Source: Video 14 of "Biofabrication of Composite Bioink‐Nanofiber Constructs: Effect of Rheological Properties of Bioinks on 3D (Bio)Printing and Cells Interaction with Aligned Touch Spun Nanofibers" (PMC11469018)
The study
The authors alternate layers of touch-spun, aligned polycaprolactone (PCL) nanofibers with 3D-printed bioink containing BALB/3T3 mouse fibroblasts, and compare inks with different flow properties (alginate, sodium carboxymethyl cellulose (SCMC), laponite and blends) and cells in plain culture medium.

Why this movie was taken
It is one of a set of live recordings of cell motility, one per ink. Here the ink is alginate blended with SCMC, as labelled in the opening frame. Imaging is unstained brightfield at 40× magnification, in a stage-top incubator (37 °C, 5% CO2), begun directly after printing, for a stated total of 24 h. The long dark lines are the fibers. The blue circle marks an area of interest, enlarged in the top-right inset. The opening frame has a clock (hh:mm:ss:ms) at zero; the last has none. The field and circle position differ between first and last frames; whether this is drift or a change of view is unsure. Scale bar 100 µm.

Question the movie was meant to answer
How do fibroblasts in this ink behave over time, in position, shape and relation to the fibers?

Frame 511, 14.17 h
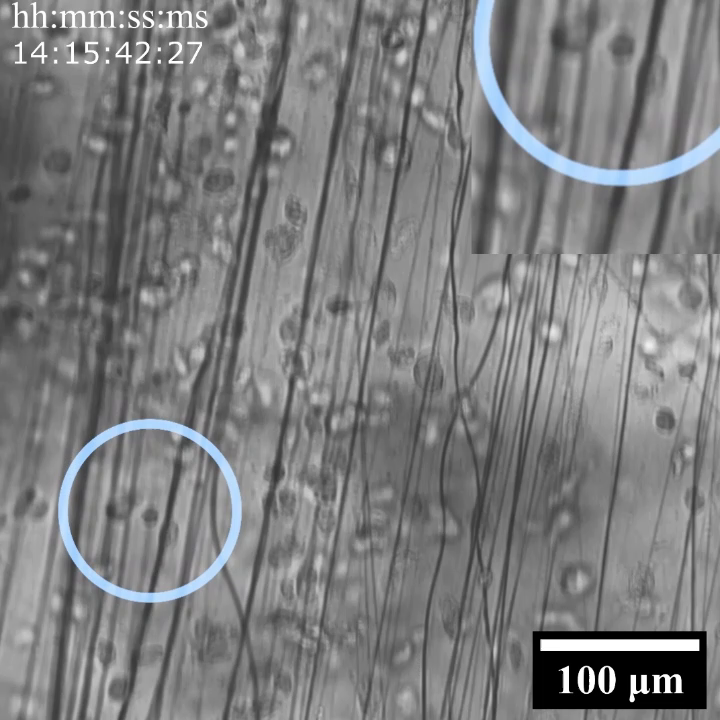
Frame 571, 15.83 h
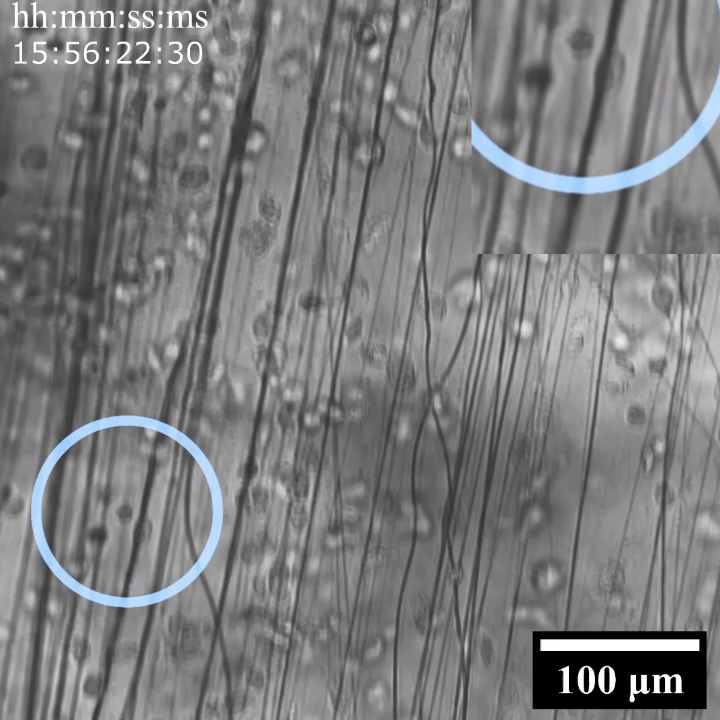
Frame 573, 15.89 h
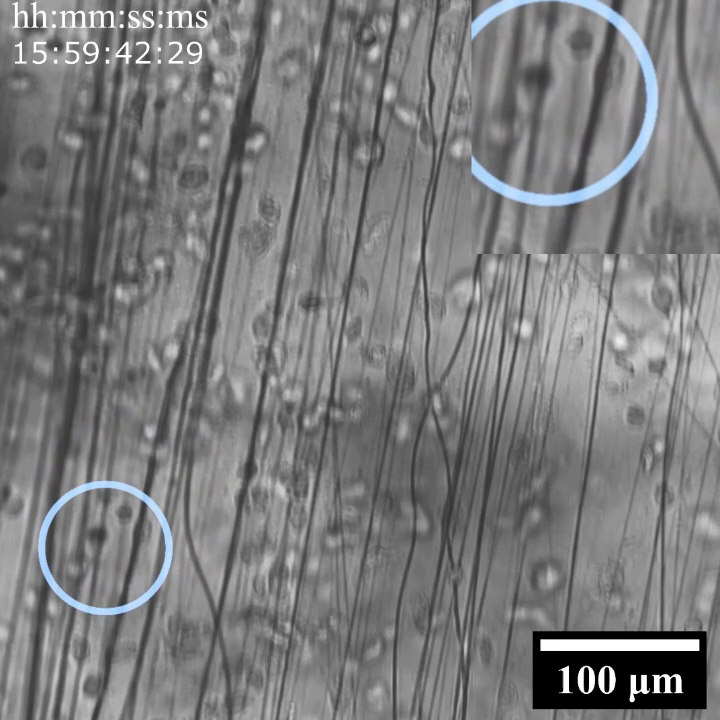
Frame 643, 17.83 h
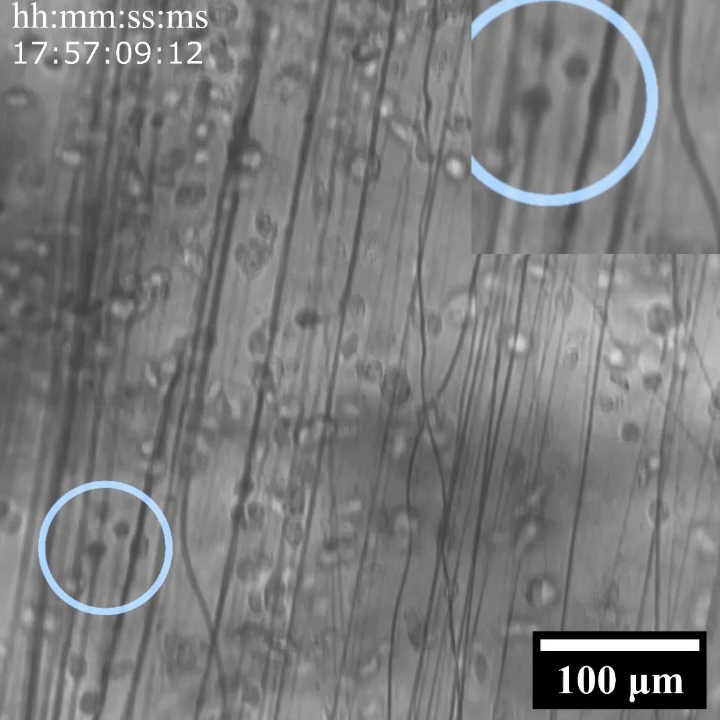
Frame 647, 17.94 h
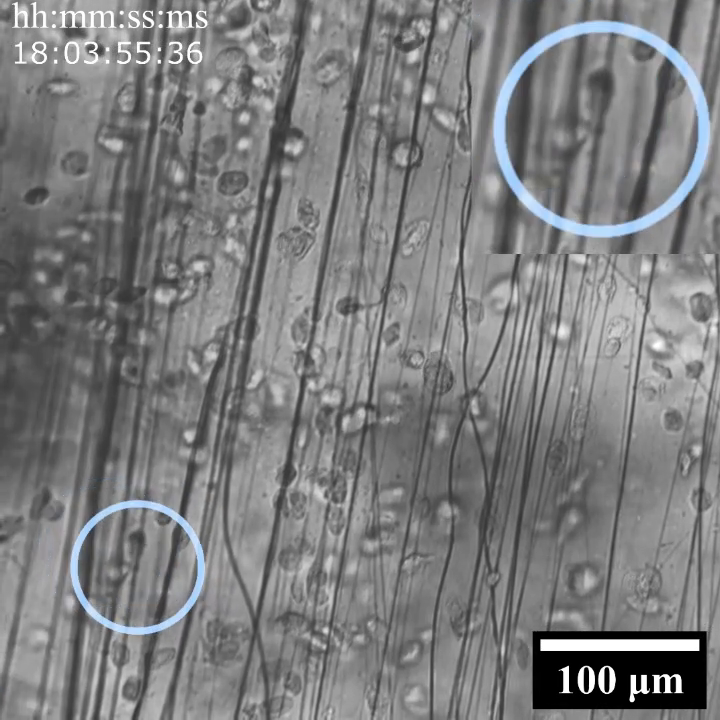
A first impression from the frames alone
A rounded fibroblast shuttles along a fiber in quick steps, out and back, without spreading. Frames: near 14.7-14.8 h the dark body draws out parallel to the fiber and re-gathers about 17 µm farther along. After hours of rest, near 19.3-19.5 h, it slides about the same distance back. Neighbouring cells and fibers stay put, so drift and focus do not explain it. Knowledge: 3T3 fibroblasts normally migrate slowly after spreading on adhesions. Inference: this resembles adhesion-poor, contraction-driven movement in a slot between fiber and gel, where the fiber supplies an axis but not a direction. If so, fibers could guide cells in a non-adhesive ink mechanically rather than through integrins. Identity across the construct shift at about 17.95 h is the weak link, because the shift was similar in size to the cell spacing.

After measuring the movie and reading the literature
Round fibroblast hops twice along a fiber
One mostly round fibroblast in a printed gel really made two quick hops of about one cell length beside a plastic fiber, but both went the same way rather than out and back, and the paper already shows and describes such movement.

The test that would settle mechanism, a label or an inhibitor, is missing; what follows is about movement of one cell.

In this ink most visible fibroblasts stay in place. The activity map from 13.6 to 24 h shows one cell leaving a long streak along a fiber, the one the authors circled; about six others change in place.

The movement is real. With frames registered on the surrounding fibers, the dark body moves about 17 µm between frames 529 and 535, about 10 min, drawn out halfway and round at the end. After some four hours' rest it moves about 16 µm more, mostly in 7 min (frames 699-703), this time staying compact. In the two hops 9 of 9 landmark matches moved at most 1 px, and the fiber beside the body shifted sideways by less than about 1 px. Drift, focus and broad ink flow therefore fail as explanations.

The first reader's weak link holds: at 17.9 h the whole field shifts by (-11,+40) px, and both dark and pale cells land where that predicts.

The title does not hold. Both hops point the same way, down the image. What goes back is a lobe: at about 20.3-20.9 h dark material reaches up to the former place and withdraws, while part of the cell remains at the new site. The argument that the fiber gives an axis but no direction loses its evidence.

Mechanism cannot be decided from unstained brightfield of one blurred cell. Ordinary fiber-guided extension and gathering is likeliest. Against it: hop 1 starts obliquely, hop 2 shows little elongation and no tail is resolved. An SCMC cell travels back and forth on a fiber with clear tails and rounds at times, so a round phase does not prove lack of adhesion, but that cell is far more spread. No comparable streak appears in the laponite blend; alginate showed no hop in the crop viewed; plain medium was not tracked.

The source paper already says that in SCMC and alginate + SCMC some fibroblasts travel about their own size with elongation, and Fig. 7c shows an arrowed cell in this ink, apparently this one. Figures 6 and S26-S27 show only later alignment. Rest-and-hop movement along fibers is known in NIH3T3 cells as slingshot migration, with recoil that is not seen here; low-adhesion blebbing movement under confinement is also known. What is added is step timing for one cell and a corrected direction. Interest is low.

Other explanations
1) Adhesion-poor, contraction-driven squeezing in a fiber-gel slot: about 18%. FOR: round rest shape, lobed outline, compact hop 2, 16-17 µm in 7-10 min. AGAINST: no bleb or slot resolved, no inhibitor; the out-and-back evidence offered for 'an axis without a direction' is absent (0 of 2 hops).
2) Slingshot (fiber stretch, release, recoil): about 7%. FOR: long rest, sudden hop. AGAINST: fiber beside the body moved sideways under 1 px in both hops. Stretch along a featureless fiber could not be measured.
3) Passive carriage by local ink flow or gel slip: about 5%. AGAINST: 9 of 9 landmarks moved at most 1 px in the hops; the body sends a lobe back. A very local slip right at the body is not excluded.
4) Two cells alternating in focus, or swapped at 17.9 h: about 5%. AGAINST: flat sharpness, intermediate frames, predicted positions met. The overlap before f529 leaves a little doubt about hop 1's start.

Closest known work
Nearest: PMC11469018 (source; opened): same movie and movement in words and Fig. 7c. Left over: only the step timing and direction for one cell.
PMC6414652 (opened): NIH3T3 on aligned fibers rest, then translocate suddenly along the fiber axis ('slingshot'), needing cRGD adhesion and contractility. Same: rest-and-hop along fibers. Differs: adhesive deformable fibers, no ink, visible recoil, which is not seen here.
PMC8423822 (opened): melanoma cells in channels move faster by blebbing when adhesion is blocked; cites Liu 2015 (not opened) on low adhesion plus confinement. Differs: cell type, and adhesion and blebs were measured.
Search openings only, not opened: PMC9982589, PMC4589685.

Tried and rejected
Drift and ink flow: 9 of 9 landmarks moved at most 1 px in the hops. Focus flicker: sharpness flat across hop 1. Identity swap at 17.9 h: rejected. Out-and-back: rejected, 2 of 2 hops same way. Sideways fiber recoil: not seen. Failed tools: a darkest-point tracker jumped to ring and fibers after f695, replaced by epoch-difference blobs; an SCMC registration script ran out of memory, replaced by an unregistered kymograph.

